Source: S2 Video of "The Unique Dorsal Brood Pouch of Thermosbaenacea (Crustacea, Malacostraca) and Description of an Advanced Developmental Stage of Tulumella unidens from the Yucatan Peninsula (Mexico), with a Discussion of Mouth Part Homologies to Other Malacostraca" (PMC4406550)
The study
The authors collected an egg- and young-carrying female of Tulumella unidens, a small crustacean of subterranean waters, from an anchialine cave in Mexico. They photographed and filmed her alive, then fixed her and studied her and her young by light and scanning electron microscopy. Thermosbaenaceans carry their offspring dorsally, under an enlarged carapace that forms a brood pouch.

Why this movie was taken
It is part of the observations of the live female before fixation, and is a close view of the brood pouch with late developmental stages inside. She was kept in a Petri dish in the lab and filmed with a Nikon D800 camera on a dissecting microscope under LED light, at 60 frames per second according to the methods. Wild-caught animal, with no stain or fluorescent marker described. Single panel; no printed clock or scale bar seen in the first and last frames, and playback speed is not stated.

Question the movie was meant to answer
What can be seen of the young inside the brood pouch of the living female, and what, if anything, do they do?

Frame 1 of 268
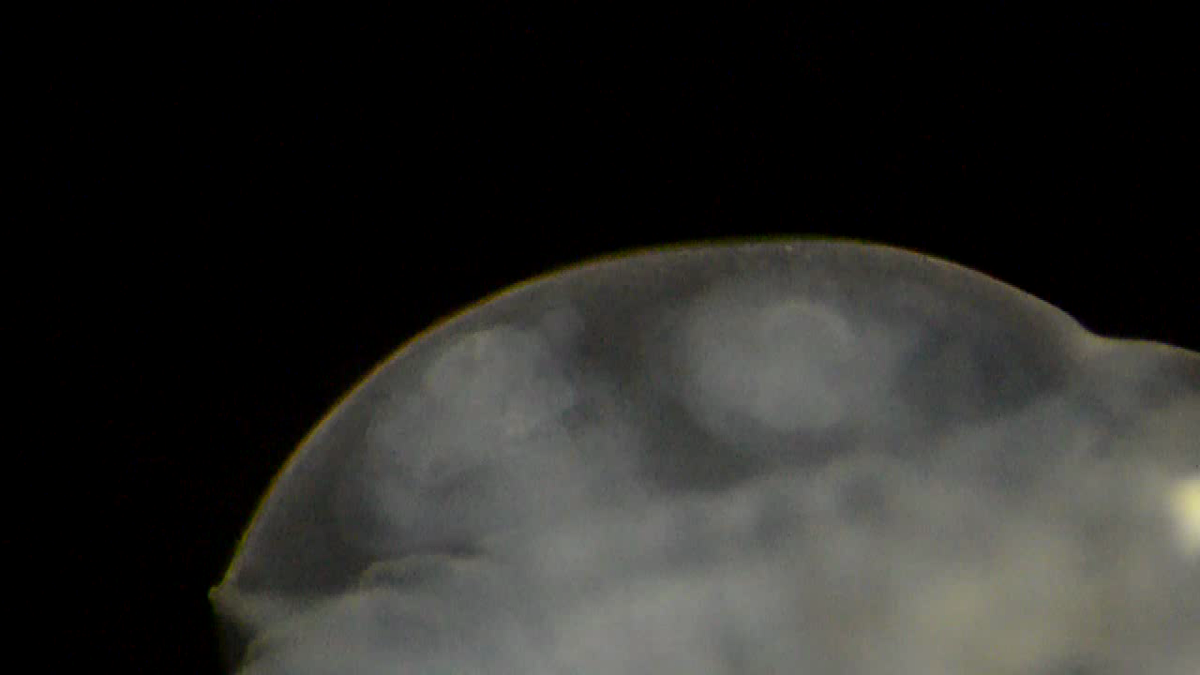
This is the brood chamber of a thermosbaenacean mother. In females of this group the carapace, a cuticle-covered fold that extends back from the head over the anterior thorax, swells into a dorsal pouch, whereas most peracarid crustaceans brood beneath the thorax. The space is outside her body cavity, so the young lie in water sheltered between carapace and back. Work on other thermosbaenaceans suggests that beating maxilliped epipods drive water beneath the carapace, which would supply oxygen to mother and brood alike, useful in often oxygen-poor cave water.

Here the carapace is fully inflated, a thin, taut dome transparent enough to show its contents without stain. The notch where it dips to the body is probably its attachment near the head, and the sharp edge at the opposite end probably its free posterior margin, though the appendages that would settle this are out of view. At least two offspring appear to lie inside, separated by clear space: one rounded and compact, the other more irregular near the presumed rear. Their pale opacity comes from light scattered by tissue and perhaps remaining yolk; limbs cannot be resolved.

A single frame cannot show movement. The coming frames test whether the young move themselves or are shifted by the mother or her ventilation current.

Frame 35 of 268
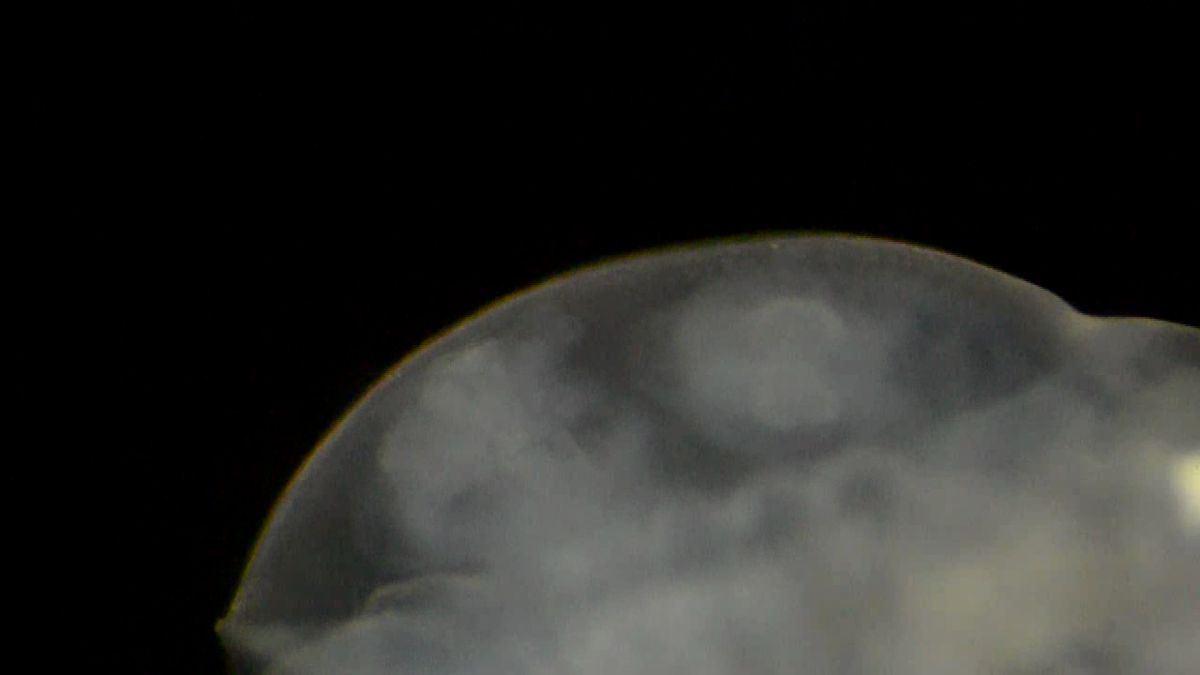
The mother's trunk tilts by a few degrees and carries the brood with it. The presumed rear margin of the carapace sinks while the presumed head-end notch rises, slowly at first and more clearly in the second half of the interval. Both offspring shift about as far as their positions along this tilt predict, so most of their displacement is passive. Her trunk muscles or legs pushing on the dish could drive it, though she may simply be settling. The dome keeps its profile as it tips, with no visible pumping by the carapace wall.

The young's outlines do change slightly: the compact one now looks notched along one side, and the rear one shows a more lobed edge. Flexing of a segmented body or limbs is possible, but tilting also alters the viewing angle and focus, so I would not call this self-movement yet. An outline that changes while the carapace stays still would be stronger evidence.

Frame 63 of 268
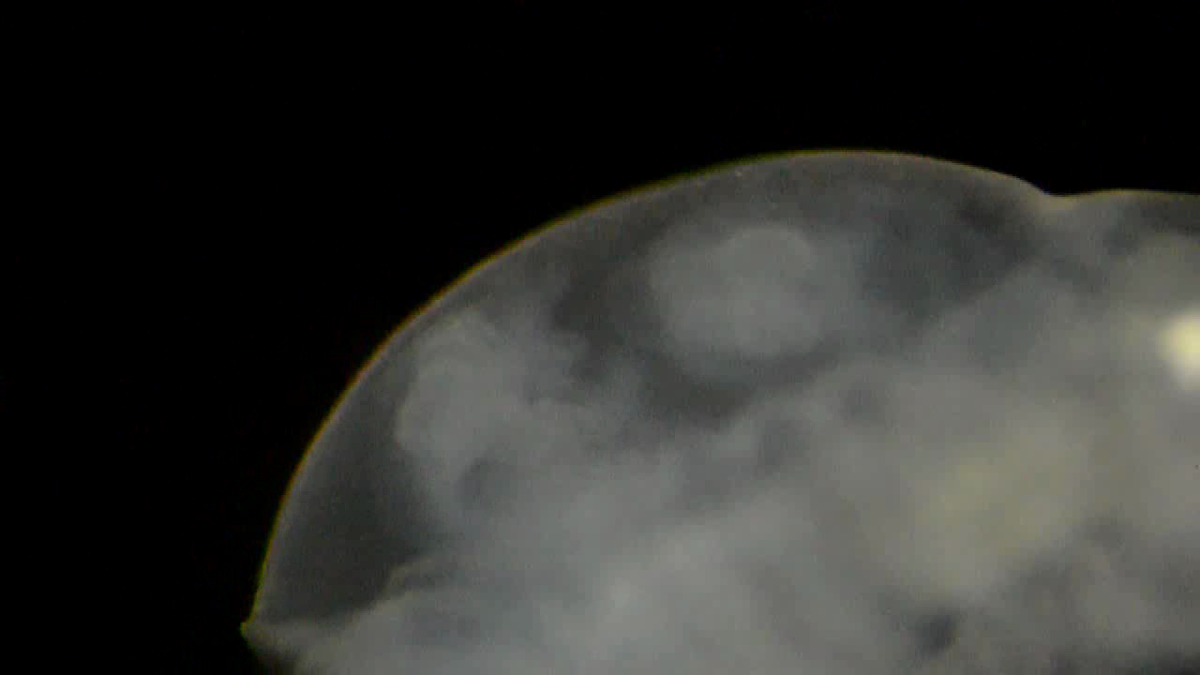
The mother keeps tilting the same way, by roughly eight more degrees. The rotation is fairly steady, with two brisker lifts of her whole body in the second half. By the end her head-end notch is clearly higher while the rear carapace margin is back near its starting level, more like the front of the body being raised than passive sinking. Leg pushing or trunk flexion is probable, but the limbs remain out of view and a disturbance in the dish is not excluded.

The carapace turns as a stiff shell: the distance from rear margin to notch stays nearly constant and the dome is neither squeezed nor pumped. The compact offspring turns with it, and its notched edge merely softens, which changing view explains.

The rear offspring does more in the last few frames. While its knobbly end stays in place beneath the dome, its paler lower body starts to shift headward and dorsally within the pouch, and the dark hollow that it encloses opens wider. The carapace rim stays equally sharp, so focus cannot explain this. It is probably the start of a body flexion, though the coinciding lift could also swing a flexible body.

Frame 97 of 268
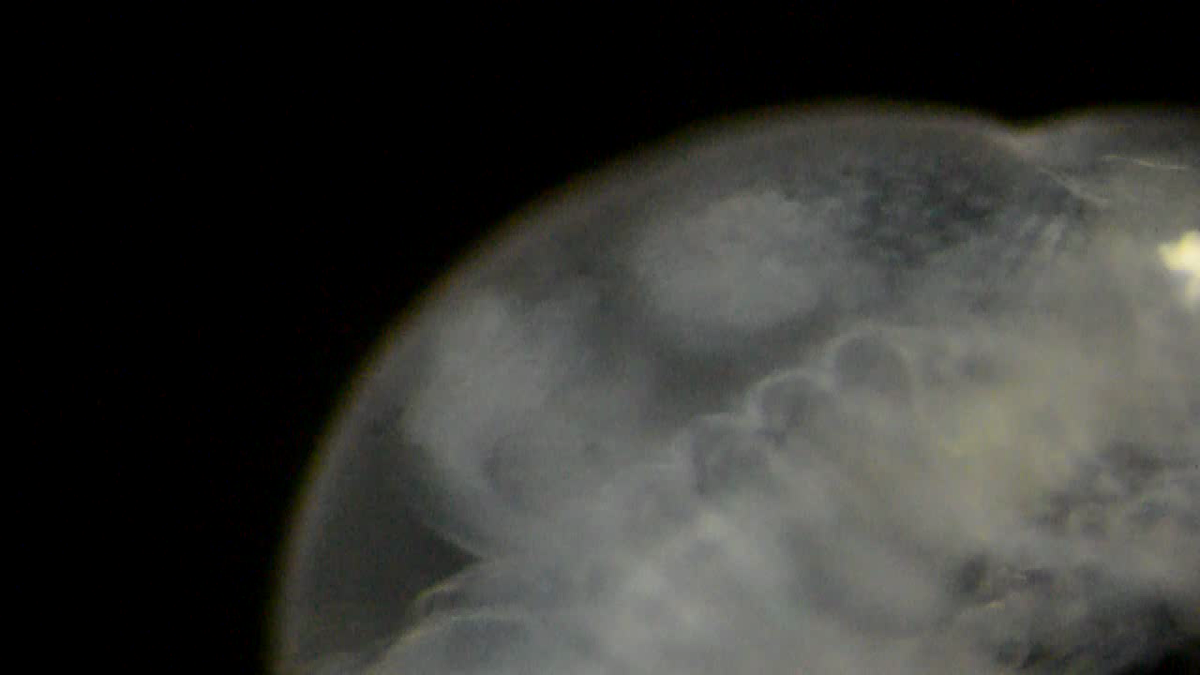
The rear offspring now partly unbends and curls again inside the pouch, the first change of a young that its mother's tilt does not explain. While its dense, knobbly end stays within about 1% of the pouch length of its place, its lower body moves headward and dorsally by roughly 5% in about ten frames spanning the start of this interval. The dark hollow closes and a slender, double-edged trunk stretches toward the mother's back. It later bends inward and the hollow begins to return. The carapace rim stays sharp during the unbending, and the compact neighbour moves far less, so neither focus nor whole-body rotation accounts for it. Muscular flexion by the young is most likely; passive swinging after the mother's lift, or overlap with another young, is not excluded.

The mother meanwhile tips about seven more degrees, taking her rear carapace margin out of view. A regular row of rounded, thin-walled bulges sharpens along her trunk as the dome blurs. Their spacing suggests limb bases or the flanks of successive thoracic segments, revealed by a deeper focal plane. The same focus shows a fine mesh and oblique striations near the notch, perhaps carapace epidermis and muscle. The later curling overlaps this focus change and is therefore less certain.

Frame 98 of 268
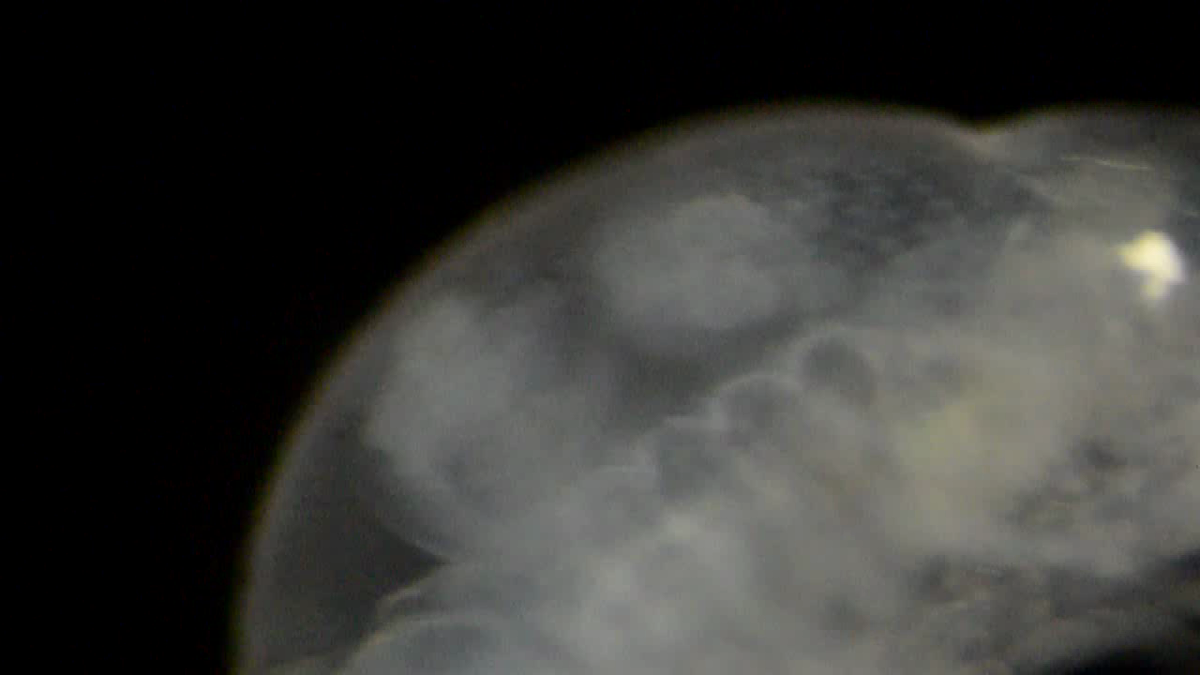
The mother's whole body jerks toward her presumed rear in this single frame step, with almost no further tilt. The carapace dome, its notch, the segmental bulges of her trunk and both offspring all travel nearly the same distance, so the brood is carried along as part of her and not stirred within the pouch. A brief push by her legs or a trunk flick is possible, but a uniform slide like this could equally come from a nudge to the dish or stage.

The two young keep their spacing from each other and from the carapace wall, and the water-filled gap between the rear one and her trunk keeps its wedge shape. Even an abrupt shift therefore produces no visible lag or slosh, suggesting that they are snugly held or move closely with the pouch water. The slight softening of the segmental row is a focus change. Neither offspring shows a movement of its own.

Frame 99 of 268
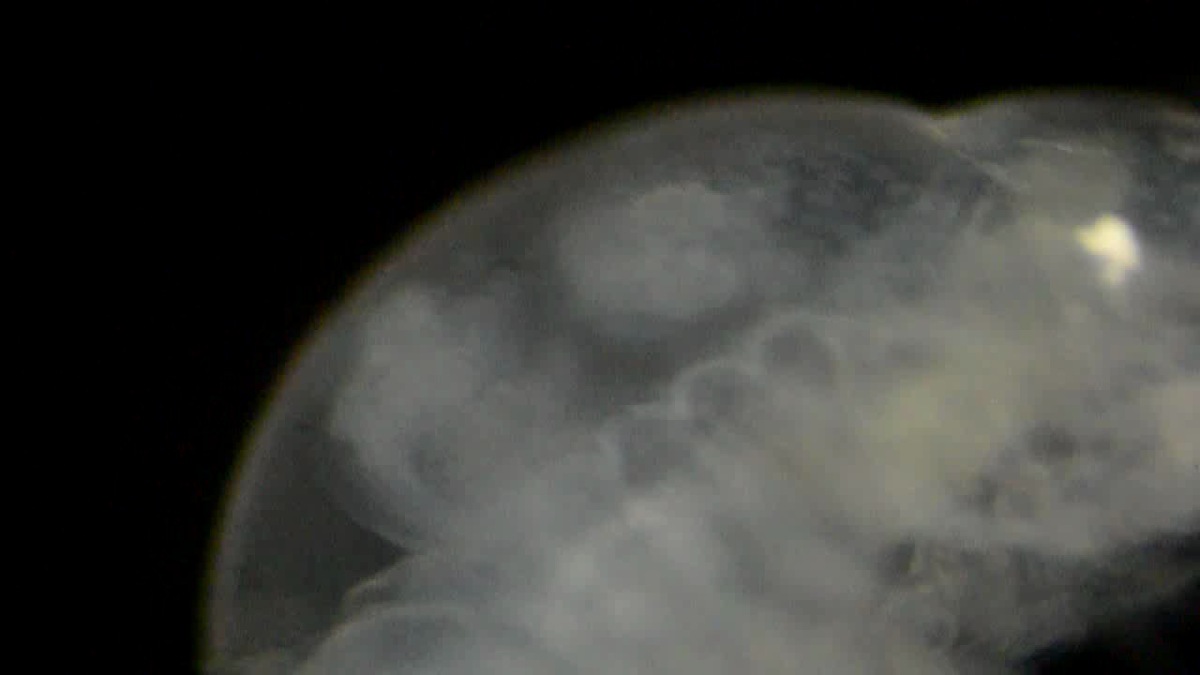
The mother slides again toward her presumed rear, and her back also rises slightly. Two jerks in a row mean the movement is continuing, either from her own pushing or from handling of the dish, and the frames do not separate these. Her trunk, carapace notch and both young move in nearly the same direction. Her front part travels slightly farther than the rear of the dome, which probably reflects a small turn toward or away from the viewer, though slight trunk shortening could look the same.

The brood remains passive. The compact and irregular offspring keep their spacing, and the water-filled wedge near the rear stays open. The rear one's dark central patch and the compact one's edges are clearer, but so are the segmental bulges of the mother's trunk, so this is mainly focus.

An oblique line now runs inward from the notch, which suggests that a carapace fold or groove continues across her flank there. Neither offspring flexes or beats a limb independently.

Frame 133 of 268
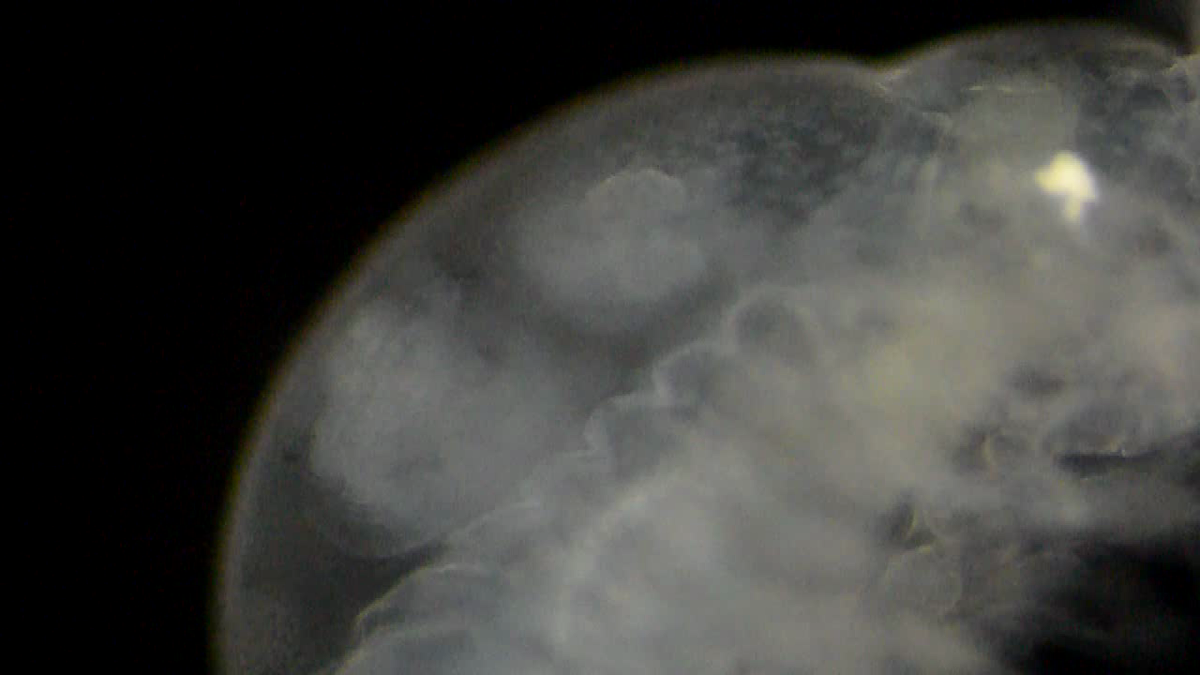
The mother's slide toward her rear continues for another frame, fades over the next two and then partly rebounds, before she returns to a smooth tilt. Her front lifts about six degrees while the rear of the pouch stays almost level. A slide with rebound would suit a body settling after a push or a knock to the dish, and the frames do not decide. The dense, bright body in front of the notch rises with her tissue, so it belongs to her and is not a fixed lamp reflection. It could be a mineral or gut deposit. An eye is unlikely, since thermosbaenaceans are blind subterranean animals (PMC7672030).

The two young turn with her and stay apart. The rear one is rounded again around its dark hollow, as a curled body would be, and holds this posture through most of the interval. Its knobbly tip and the compact one's two-lobed form sharpen with the dome and partly fade as her segmental row returns, so focus explains those details.

Near her underside, curved edges and a dark gap become visible at the mouthparts or front limbs. Their brightness alternates between successive frames while the pouch does not, so these appendages are probably beating fast.

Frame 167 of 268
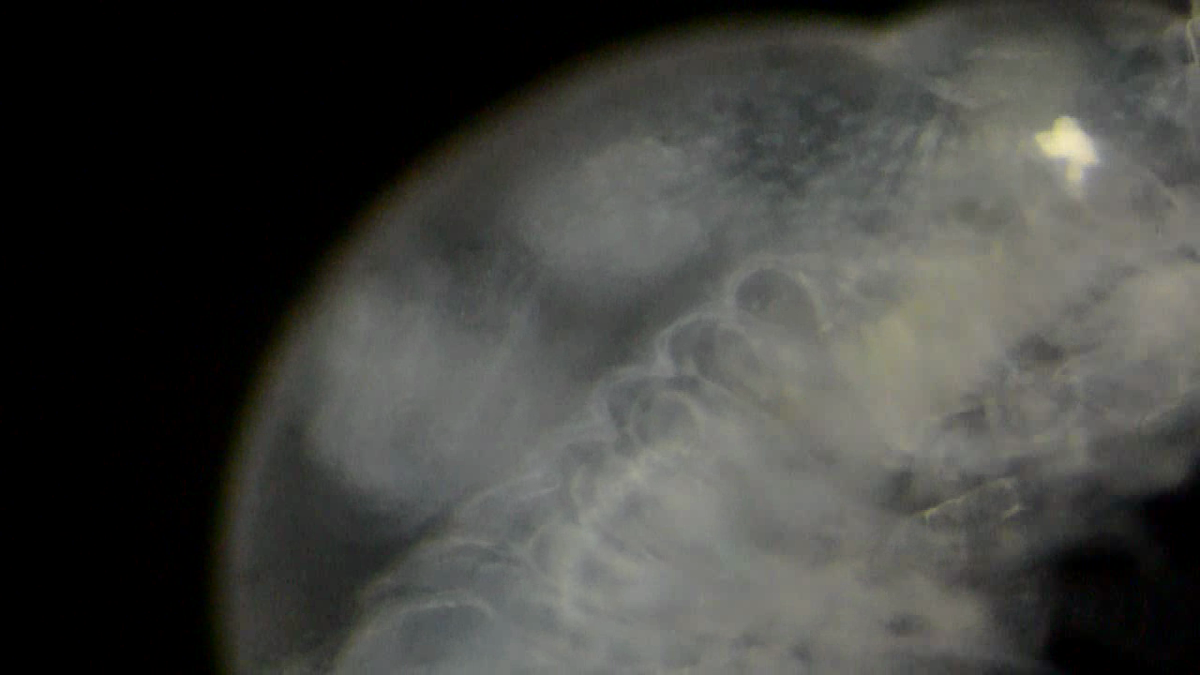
The mother is beating appendages beneath her head and front thorax very fast. The blades and the dark gap near her mouthparts or limb bases switch between two arrangements in alternate frames: in one a pale limb crosses the gap and leaves only a slit, in the next the gap stands open. This recurs through the interval, so a stroke lasts about two frames, or roughly 30 beats per second if the film runs at real speed. With only two samples per stroke the true rate and path are uncertain, and any slow drift of limb position may be an illusion of sampling. The pouch and young show almost none of this alternation. Such a rhythm would suit ventilation or a feeding current, but no water movement is visible and the particular appendages cannot be named.

Her carapace tilts only about two more degrees. Along her trunk, the segmental bulges sharpen into overlapping, double-contoured loops while barely moving, so focus is revealing paired or layered walls, probably limb bases or segment flanks.

Both young rise with the tilt and stay apart. Faint parallel streaks appear over the rear one, perhaps its limbs or setae or overlying maternal tissue; they do not beat.

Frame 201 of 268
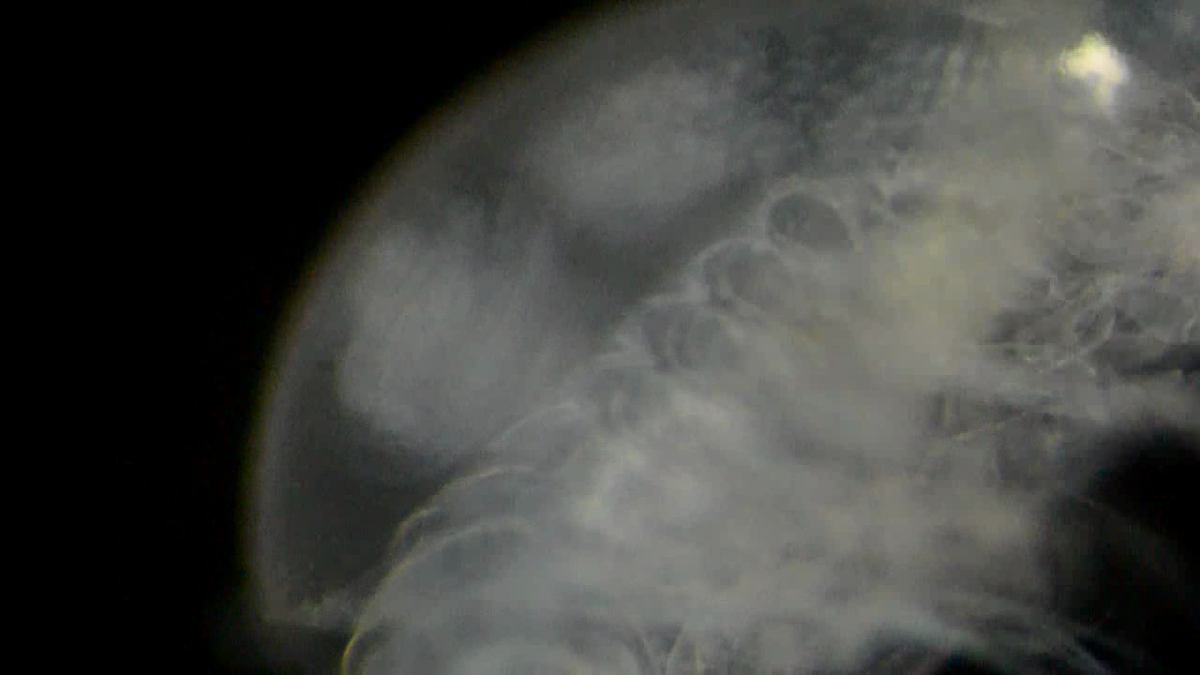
The mother's front body now rises as a whole more than it tilts: carapace, trunk and brood lift together with only about two degrees of further rotation, most quickly at the end. This brings the rear edge of the carapace back into view as a sharp corner standing clear of her trunk, with curved segments passing beneath it. That supports its identity as the free posterior margin. A pale, frosted fringe runs from this corner to her back and spans the gap, so the chamber's rear opening is probably not simply open. In this species a companion film by the same authors is described as showing long marginal spines that seal the pouch behind, and the fringe probably belongs to that barrier, which could hold young in while letting water through.

Fine curved filaments, probably setose thoracic limbs, appear under her body late in the lift, while the mouthpart region keeps switching between alternate frames, at least through most of the interval. Beating thus continues, though it cannot be tied to the rise.

Midway, the rear offspring shows short, finger-like projections and a knobbly end near the carapace wall, consistent with formed appendages in an advanced stage. They sharpen with the dome and blur again without a visible stroke, and both young keep their places.

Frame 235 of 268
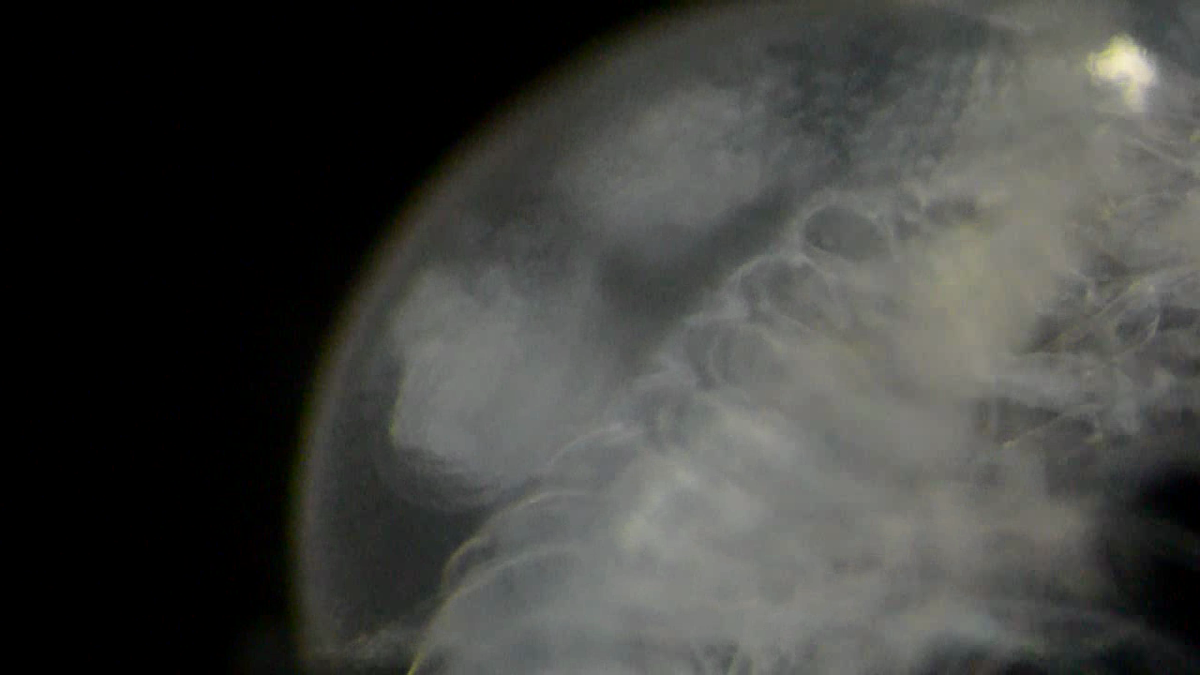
The mother is moving jointed limbs beneath her body, which ties the fast ventral beating to real appendages. Slender limbs with distinct articulations come into view below the yellowish tissue, probably thoracic legs or mouthpart palps, and their joint angles change while her carapace barely moves. Parts of this region again alternate from one frame to the next, so some limbs are stroking about as fast as the film can sample. An apparent slow bend or swing across many frames may therefore join different strokes, and I would not read one limb's path from it. Muscles within the limb segments must be driving the motion, because neither whole-body movement nor focus alone changes joint angles in this way.

Her body then shifts toward the head within a few frames, and the rear carapace margin sinks more than the front, adding a degree or two of tilt. Limb beating was already under way before the shift, so leg pushing is possible but not shown.

Both young keep their places. As focus returns to the dome, the rear one's scalloped edge and a faint fringe along its underside sharpen, perhaps folded limbs or a surrounding membrane. It shows no clear stroke of its own.

